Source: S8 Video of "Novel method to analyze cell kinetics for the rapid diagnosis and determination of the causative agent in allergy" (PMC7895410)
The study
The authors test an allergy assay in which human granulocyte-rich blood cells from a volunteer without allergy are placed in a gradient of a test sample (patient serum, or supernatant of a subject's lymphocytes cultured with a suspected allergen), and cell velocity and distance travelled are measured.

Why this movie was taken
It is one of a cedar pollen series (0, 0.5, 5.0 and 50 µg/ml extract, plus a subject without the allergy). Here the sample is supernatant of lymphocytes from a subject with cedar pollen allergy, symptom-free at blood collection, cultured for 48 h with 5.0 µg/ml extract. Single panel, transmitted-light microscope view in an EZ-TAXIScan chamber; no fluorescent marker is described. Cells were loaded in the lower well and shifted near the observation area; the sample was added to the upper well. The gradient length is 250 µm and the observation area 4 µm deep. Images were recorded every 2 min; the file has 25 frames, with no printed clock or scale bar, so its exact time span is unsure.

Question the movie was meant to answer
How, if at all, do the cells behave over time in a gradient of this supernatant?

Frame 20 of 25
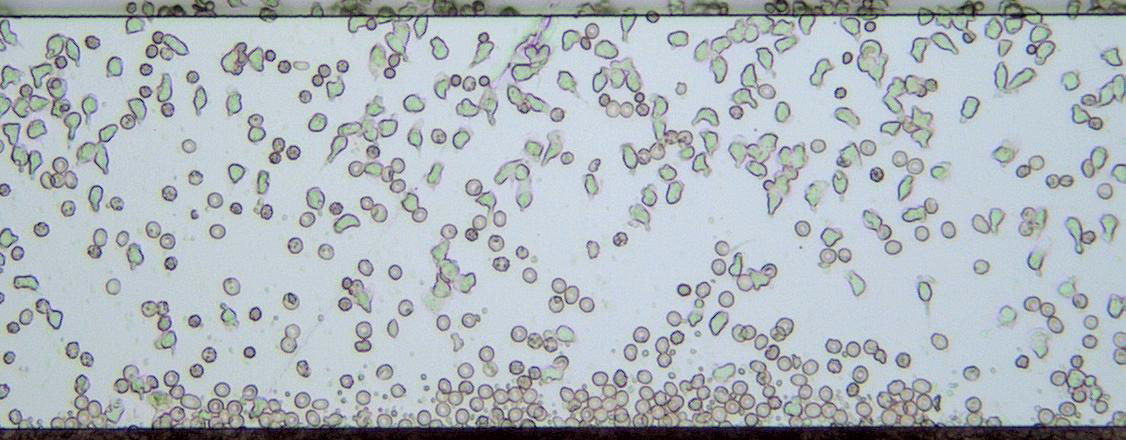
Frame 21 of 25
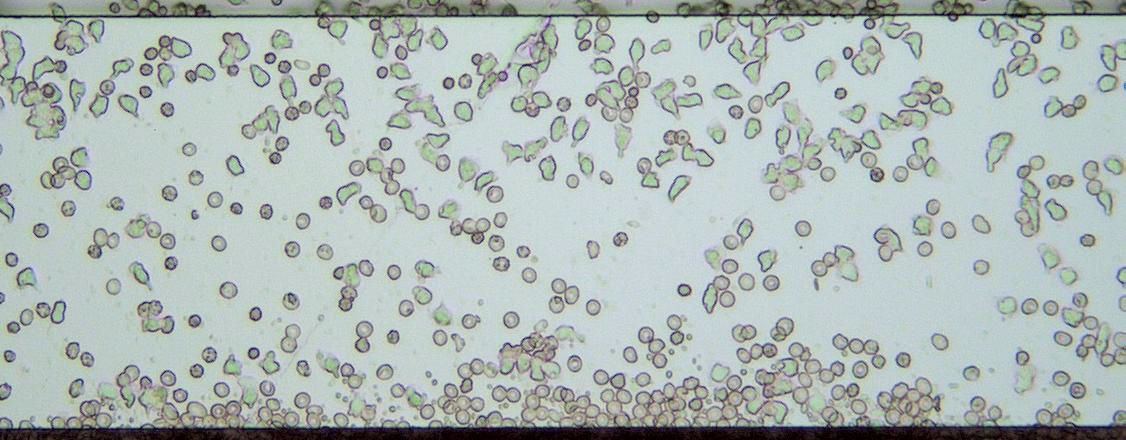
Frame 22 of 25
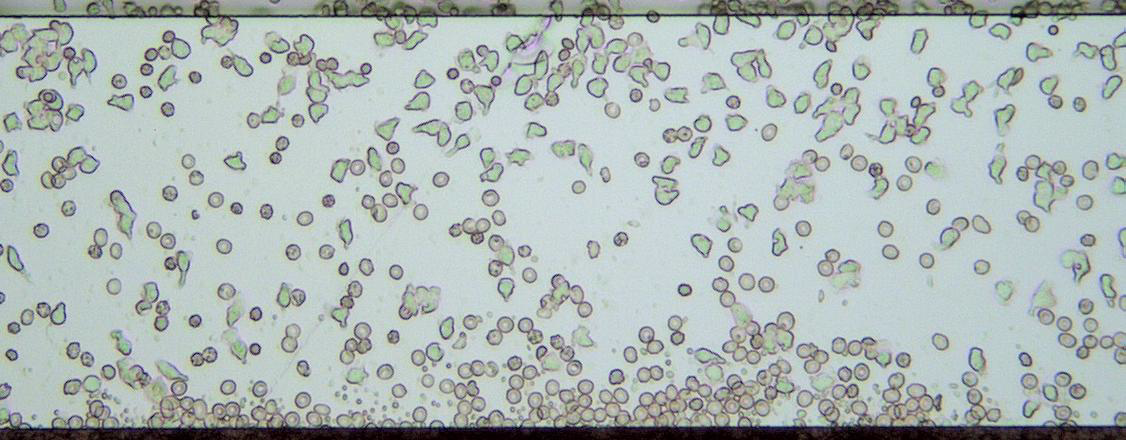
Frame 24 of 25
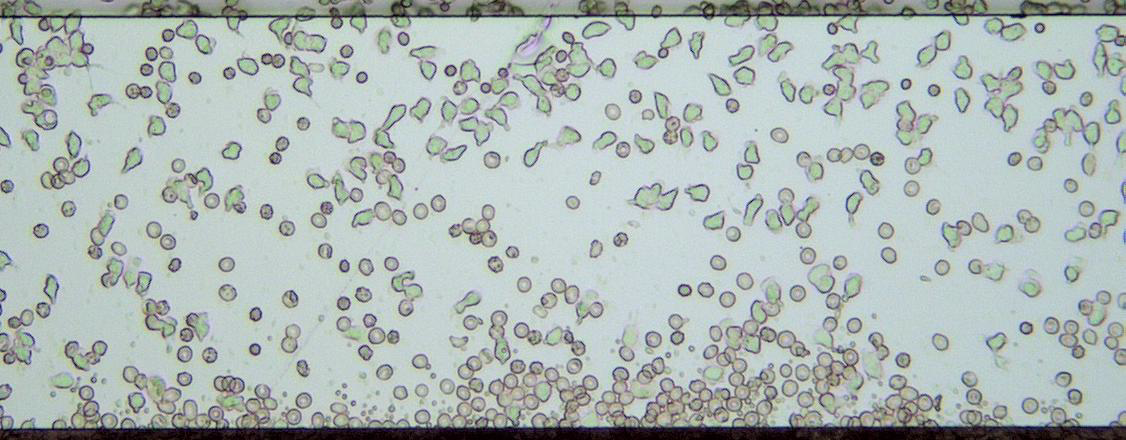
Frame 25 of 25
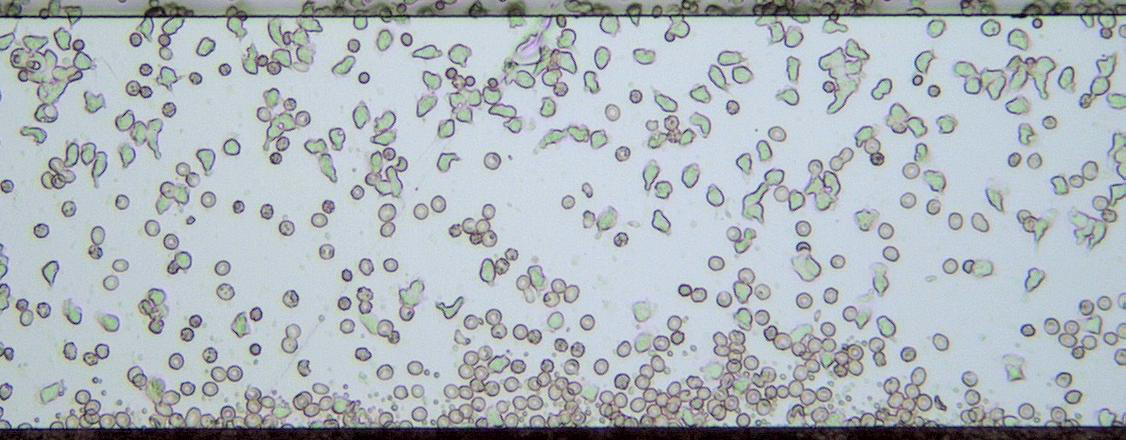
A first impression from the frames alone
Red-cell-like bodies appear to be held inside granulocytes in the only long-lasting crowd. Seen: in this crowd, dark and pale round bodies of about red-cell size stay within granulocyte outlines across frames, and two such cells are rounded. Most other clumps dissolve sooner. Inference: engulfment could arrest the carriers and anchor the crowd, or the cells may simply overlap in a shallow space. Uptake of red cells by granulocytes is unusual in blood from a healthy donor and could reflect damaged or opsonised red cells or a strongly activating supernatant.

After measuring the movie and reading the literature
White blood cells appear to swallow red cells
In a lab test for pollen allergy, two migrating white blood cells appear to hold red-cell-like bodies, and in the non-allergic control movie 48 of 50 red cells tracked as lost nearest the sample left an empty place, while at least seven white blood cells there show inclusions; uptake itself was not proven.

No file here can prove uptake: there are no optical sections, dyes, blood groups or blocking experiments. What follows is appearance and position.

Granulocyte preparations carry red cells, which lie scattered over the chamber before granulocytes arrive. The first reader saw red-cell-like bodies inside granulocytes in a late crowd of the 5 ug/ml movie. Two such carriers can be followed. One holds a rimmed body of red-cell colour in frames 20-23, turning greener in frame 24. A second rounded cell shows a stable pale inclusion in frames 23-25, next to where a dark body sat in frames 20-21; that they are the same body is inferred. Such cells are rare: none of 40 randomly drawn S8 cells was a clear case. Whether this was the only lasting crowd, and whether carriers are slow, was not measured, so anchoring is unproven.

The non-allergic subject's 50 ug/ml movie, S10, differs. Red cells go missing in order from the sample side, at median frames 3, 5 and 6.5 in successive bands. Of 50 lost there, 48 left an empty place, with little granulocyte signal nearby, against 2 of 48 in S8, 7 of 33 in S9 and 1 of 27 in S6. By frame 8, 9% of upper red cells remain in place, against 82-89% in S6, S8, S9 and PHA and 67% with P3 serum. Pale remnants mark the front. Later some granulocytes show dark, then pale inclusions; about seven distinct cells are clear among displayed hits.

Two measurements speak against a movie difference in inclusions: the automatic rate was no higher in S10 (15/388 against 28/553 in S8), and the blinded montage gave two S10, two S9, one S6 and no S8 crops. The first counts touching red cells, the second under-samples vacuolated cells, but neither supports frequent uptake. The loss front is the firmer result; inclusions rest on unblinded inspection.

The best reading is occasional erythrophagocytosis in S8, and in S10 damage to red cells by something from the sample followed by some uptake. Mismatched antibody with complement is possible but untested, and the opened paper PMC7257204 found no monocyte uptake with 12 selected ordinary plasmas. S8 lacks the front and may have another cause.

The source paper discusses only migration; Fig 4 does not resolve inclusions, and its non-allergic panel may be a different recording. Neutrophil erythrophagocytosis is already known from patient smears (entries only). What is left as new is its apparent occurrence in this assay, in single movies.

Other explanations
1. Overlap without uptake (about 0.3 for S8 A). For: transmitted light, no sections, frequent contacts, A's colour and shape change in f24. Against: a complete rim within the carrier for five frames in a 4 um deep space.
2. Pale inclusions are ordinary vacuoles (about 0.35 for S8 B; possible for some S10 cells). For: pale, no direct dark-to-pale tracking. Against: in S10 dark inclusions come before pale ones in the same area.
3. Granulocyte-in-granulocyte or apoptotic fragment (about 0.1). Against: A has free-red-cell colour until f24.
4. S10 red cells detached or washed away instead of lysed (about 0.3). For: most leave an empty place. Against: pale remnants in place, ordered front, neighbours unmoved before loss.
5. Toxic or osmotic effect of 50 ug/ml extract. For: S9 also shows 4 of 9 empty places in its top band. Against: S9 overall 7 of 33 against 48 of 50 in S10; but this is one movie each.

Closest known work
Nearest opened: PMC7257204 (passages): high-titre anti-A IgM/IgG with activated complement causes monocyte erythrophagocytosis. Same: antibody and complement driving red-cell uptake. Differs: monocytes, flow cytometry, no migration; and 12 of 12 selected ordinary donor plasmas gave no uptake, which weakens the ABO idea here. Not opened, seen only as search entries: PMC9713226 (neutrophil erythrophagocytosis in paroxysmal cold haemoglobinuria), PMC9834606 (MDS with cold agglutinin disease), PMC6745341 (haemolytic disease of the newborn), PMC13127751 (antibody-dependent neutrophil phagocytosis of infected red cells). Left as new: apparent red-cell loss and inclusions inside a granulocyte chemotaxis assay; no hit in my searches described this.

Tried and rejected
Measurements against the reading: (a) The automatic pale-inclusion rate in f16-25 is not higher in S10: S10 15/388 (3.9%), S8 28/553 (5.1%), S6 18/290 (6.2%), S9 48/656 (7.3%), S1 17/579 (2.9%), S2 36/539 (6.7%); early-frame rate in S6 was 4/20. Rejected as a rate because touching red cells trigger it. (b) Blinded montage, 40 cells per movie: 2 S10 (positions suggest the same cell twice), 2 S9, 1 S6, 0 S8; it does not favour S10 or S8, though its filter under-samples vacuolated cells. (c) On recheck, 13 (not 14) of 14 displayed S10 hits are clear, and repeats reduce them to about 7 distinct cells; that audit was not blind. (d) The S10 in-place fraction is not monotonic (0.09 at f8, 0.20 at f10), as arriving granulocytes can mimic the template. (e) P3 serum also loses upper red cells by f8 (0.67 in place) without evident uptake. (f) S9 top band: 4 of 9 empty places. (g) A turns greener in f24. 'Large scale' uptake in S10 was withdrawn: it was not counted.

